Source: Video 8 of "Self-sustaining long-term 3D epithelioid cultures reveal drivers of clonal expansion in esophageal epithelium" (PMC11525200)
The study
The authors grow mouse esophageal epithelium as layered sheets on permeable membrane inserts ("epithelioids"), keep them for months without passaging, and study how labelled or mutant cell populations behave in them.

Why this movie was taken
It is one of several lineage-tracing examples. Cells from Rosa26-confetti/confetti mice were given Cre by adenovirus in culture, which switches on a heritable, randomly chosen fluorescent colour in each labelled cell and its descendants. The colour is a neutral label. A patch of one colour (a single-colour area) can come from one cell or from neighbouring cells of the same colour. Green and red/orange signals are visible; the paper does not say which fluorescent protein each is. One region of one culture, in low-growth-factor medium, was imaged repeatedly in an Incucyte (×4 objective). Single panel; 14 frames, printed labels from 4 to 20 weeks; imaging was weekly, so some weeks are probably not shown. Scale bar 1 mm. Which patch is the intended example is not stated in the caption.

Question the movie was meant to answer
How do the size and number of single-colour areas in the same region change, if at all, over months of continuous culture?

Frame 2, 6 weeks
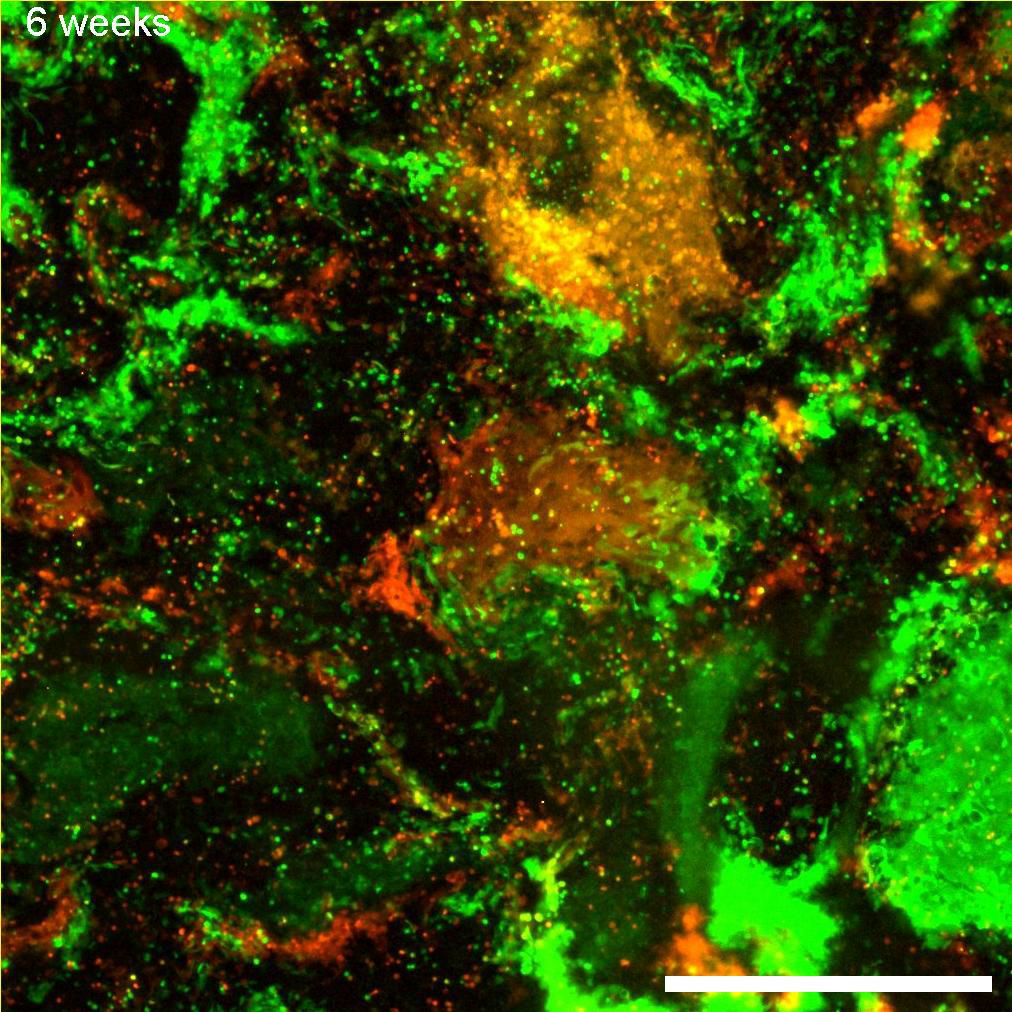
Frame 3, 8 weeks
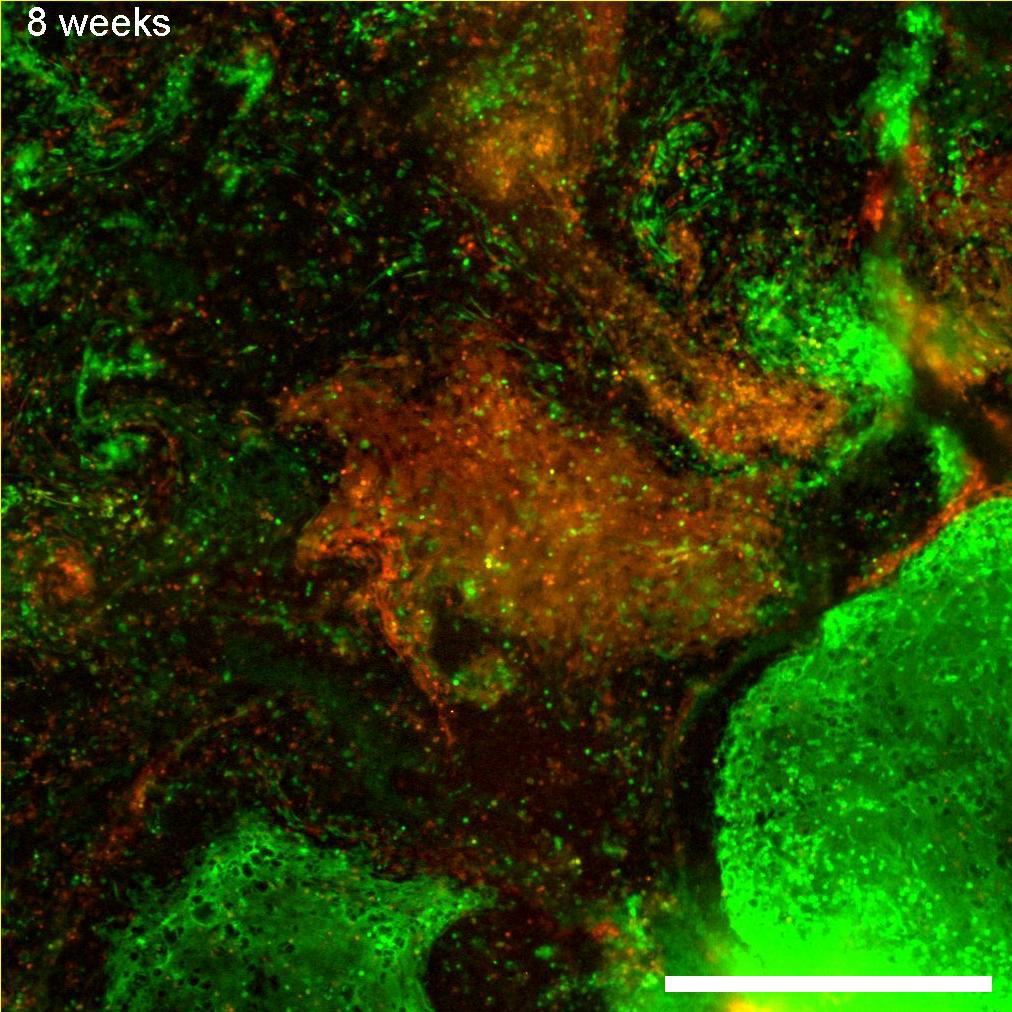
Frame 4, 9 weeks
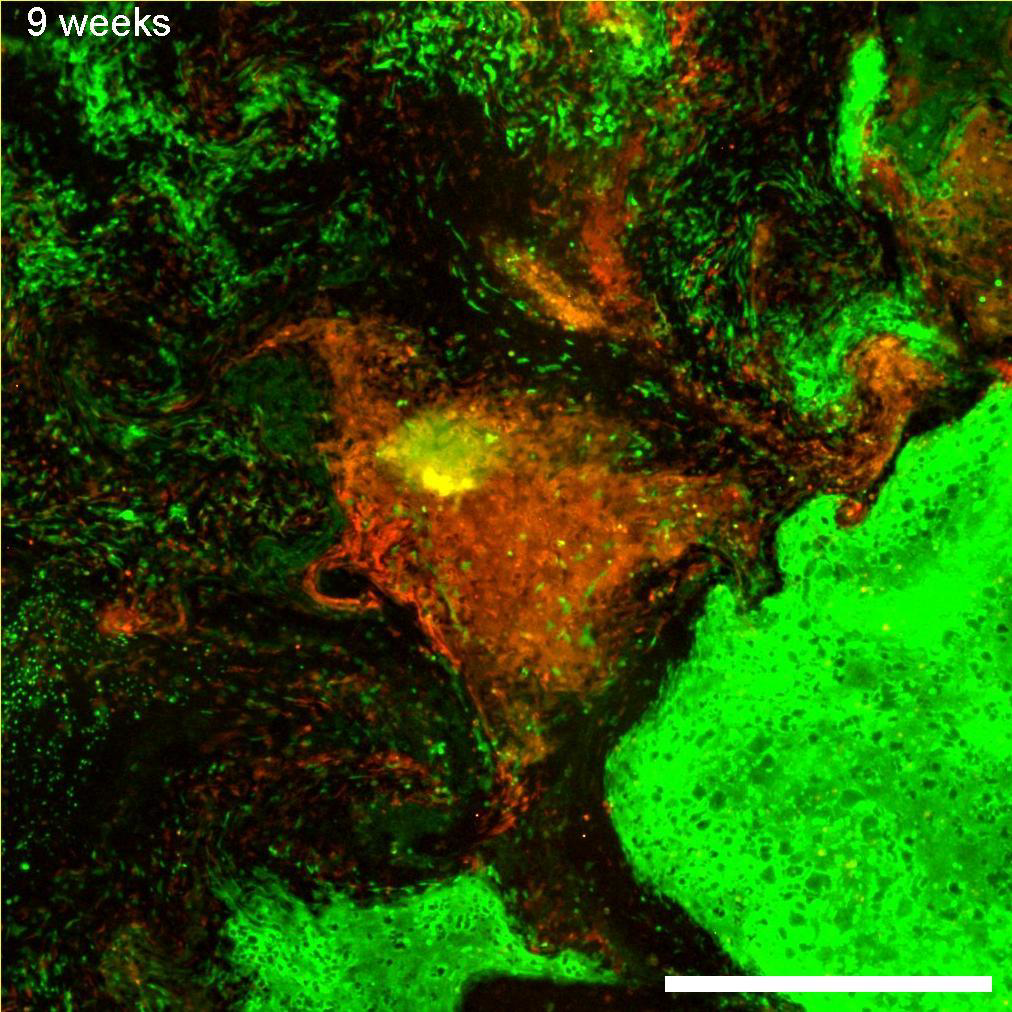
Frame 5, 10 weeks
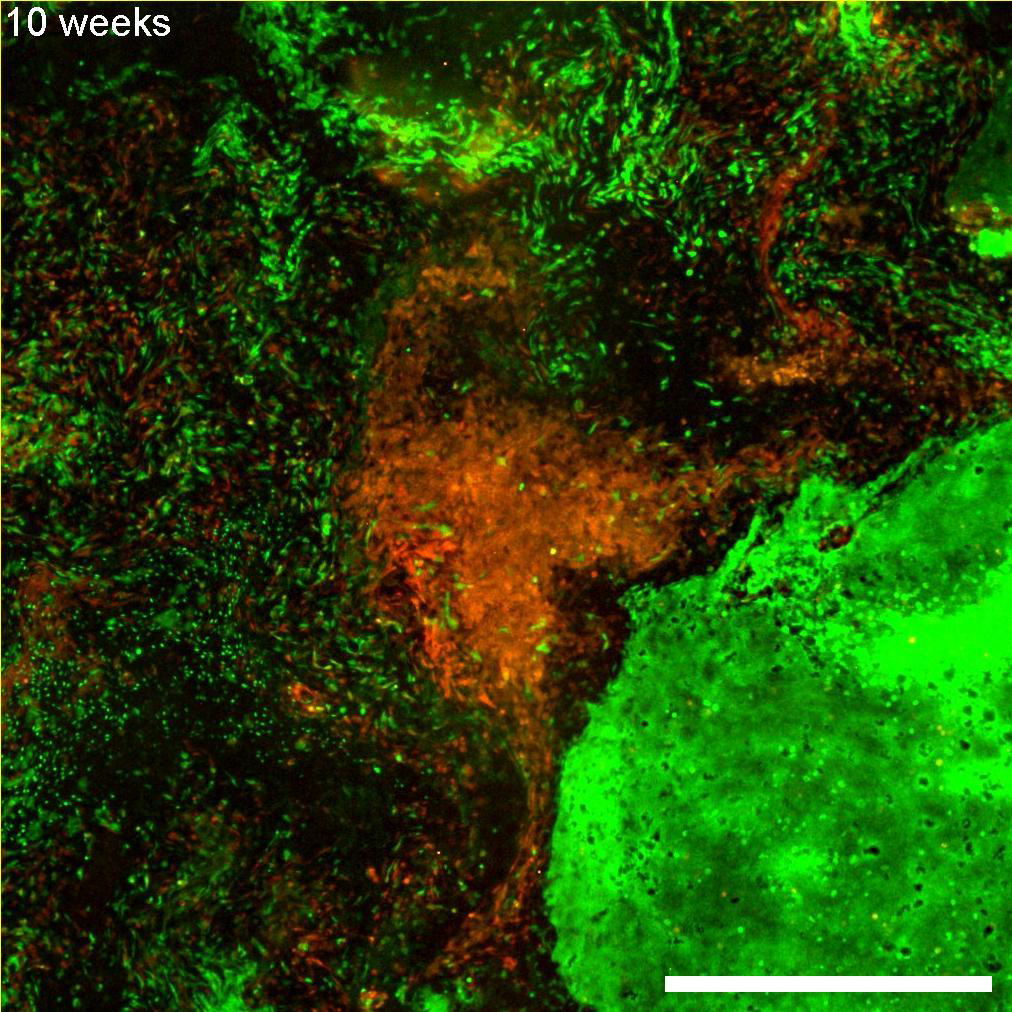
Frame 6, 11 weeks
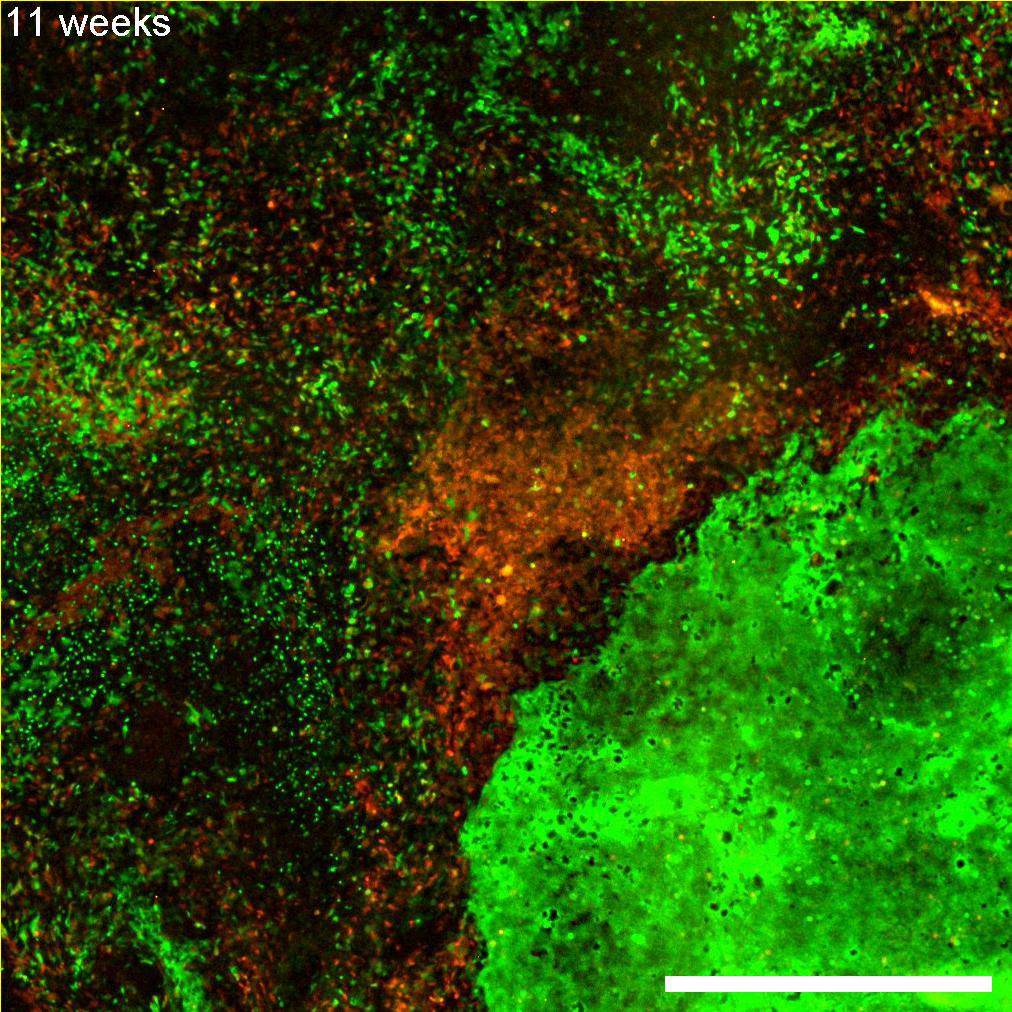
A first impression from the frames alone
One neutral-labelled domain enlarges for months as a cohesive block with a sharp border. The frames show a GFP-like area going from a patch at the edge to nearly half the field, with a continuous sharp margin, while other labelled areas shrink or scatter. Balanced random fate predicts slow area change and ragged clones. Sustained one-sided gain suggests an acquired advantage (mutation, chromosomal change or culture adaptation), merging of same-label neighbours, or passive transport by tissue flow. Part of the late gain is shared movement with nearby landmarks, so advantage is only one option.

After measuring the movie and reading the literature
One green patch keeps growing, as already reported
A single green patch in a cultured mouse oesophagus sheet really does spread about seven-fold between weeks 8 and 20, but the paper already shows this very patch as its "growing" example, and part of the green mass at the end is a second green patch that grew up against it.

The first reader saw a green domain come in from the right and fill nearly half the field. It does: from 0.13 of the field at week 8 to 0.45 at week 20. Supplementary Video 7 shows the same domain uncropped. Separated there from a neighbour by a hand-placed line, it grows from about 2.5 to 16 mm2, roughly seven-fold. The strictest threshold breaks up at week 20, but the growth to week 18 is seen at all three.

Three details change the picture. A second green domain meets the first from below, so the final green mass is two areas. The frame shifts by about 0.5 mm relative to Video 7, so some border movement is framing. The right edge, out of view, is ragged.

The paper already reports this. Extended Data Fig. 4d arrows this same domain as its 'Growing' example, one of 23 growing areas among 351; the main movie is the 'Biphasic' example, about the orange patch that shrinks beside it. The authors conclude that most behaviour is neutral drift. Of four other fields, one clearly repeats such growth (Video 6), one shows large green areas only at its edges, and two show the shrinking areas they were chosen to show.

Is an advantage needed? The decisive tests, genotype, EdU and density on both sides, could not be run. What I could test is size, for this one patch. A neutral disc of its starting area, simulated cell by cell with generous turnover, hardly changed in 6 of 6 runs. With multi-cell units at the paper's fitted rate, none of 950 runs reached even 8 mm2. That suggests something beyond neighbour-by-neighbour chance. But an unstructured version of the same rate gave 0.2-0.8% for 12 mm2, this patch was hand-picked, and my conversion assumes the paper's unlabelled area axis is in pixels. The outline is no help: a neutral disc this size also stays smooth, which removes the first reader's argument that a neutral patch should be ragged.

The first reader listed advantage, merging and flow. Merging is seen, for the neighbour. Advantage and flow remain open. Some other sequenced areas carried shared, probably pre-existing mutations, Notch1 most often; none is tied to this patch. Neighbours are stretched and swirled at weeks 8-10, so movement may contribute.

In short: observation confirmed and already published, cause untested. The small remaining point is that averages that look neutral do not show that the largest patches are, an argument already made for human skin.

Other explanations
Shares are judgements and sum to 1.

1. Neutral drift in some multi-cell form, as the paper concludes: 0.3. For: mean size, number and total area fit; 71% of mutations have VAF below 0.1; unstructured probability 0.2-0.8%. Against: 0 of 950 lattice runs.

2. Non-genetic cause: cohesive spreading, tissue flow, or unequal colony-forming ability: 0.35. For: stretched, swirling neighbours at weeks 8-10 and an orange patch that deforms and scatters; only 26% of sequenced areas had a clonal mutation, in 192 genes. Against: no direct test; flow was not tracked.

3. Advantage present before labelling: 0.2. For: 80% of clonal mutations were shared between areas, Notch1 frameshift commonest; Notch1 loss is advantageous in vivo. Against: no genotype for this patch.

4. Change acquired in culture: 0.1. For: chromosome 10 gain in 17-29% of cells at 8 months. Against: later than this movie, whole cultures, and the authors find little evidence of in vitro drivers.

5. Merging as main cause: 0.05. Seen: the lower domain abuts and would inflate the total to 19.6 mm2; but the separated upper area grows too. Unseen merging before week 6 is possible.

Artefact: the framing shift (0.5 mm) cannot create growth in the uncropped Video 7; threshold choice changes size, not direction up to week 18.

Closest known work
Nearest: PMC11525200 (source, opened in passages): same patch, same growth, classed Growing. Left as new: only the remark that this one patch is larger than nearest-neighbour neutral replacement readily gives.
PMC5654977 (opened, passages): human epidermal clone sizes have a neutral shape but too large a scale for neutral drift; the same argument in another tissue, by sequencing.
PMC7080751 (opened, passages): mouse oesophagus in vivo, division 2.9/week, symmetric probability 0.06-0.10; the neutral baseline.
PMC9925379 (opened, passages): Notch1 mutants expand in mouse oesophagus; not linked to this patch.
PMC8510697, PMC6685019: search abstracts only.

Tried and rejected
Compactness as evidence against neutrality: rejected. Largest neutral patches from small starts were ragged (solidity 0.29-0.44), but a neutral disc of this patch's size stayed at 0.9, so the smooth outline does not discriminate.
Watershed split leaked between the two green domains; replaced by a hand line.
Unsplit area, 19.6 mm2: two domains.
Growth law: linear area (R2 0.988) and linear radius (0.962) both fit.
Largest-to-mean ratio in Video 6 (24-41): fragments and merging; not used.
The um2 reading of the paper's axis makes the neutral probability zero; not relied on, as the unit is unprinted.
Colour bias toward green: noticed by eye, not tested.
Tissue flow: not tracked.

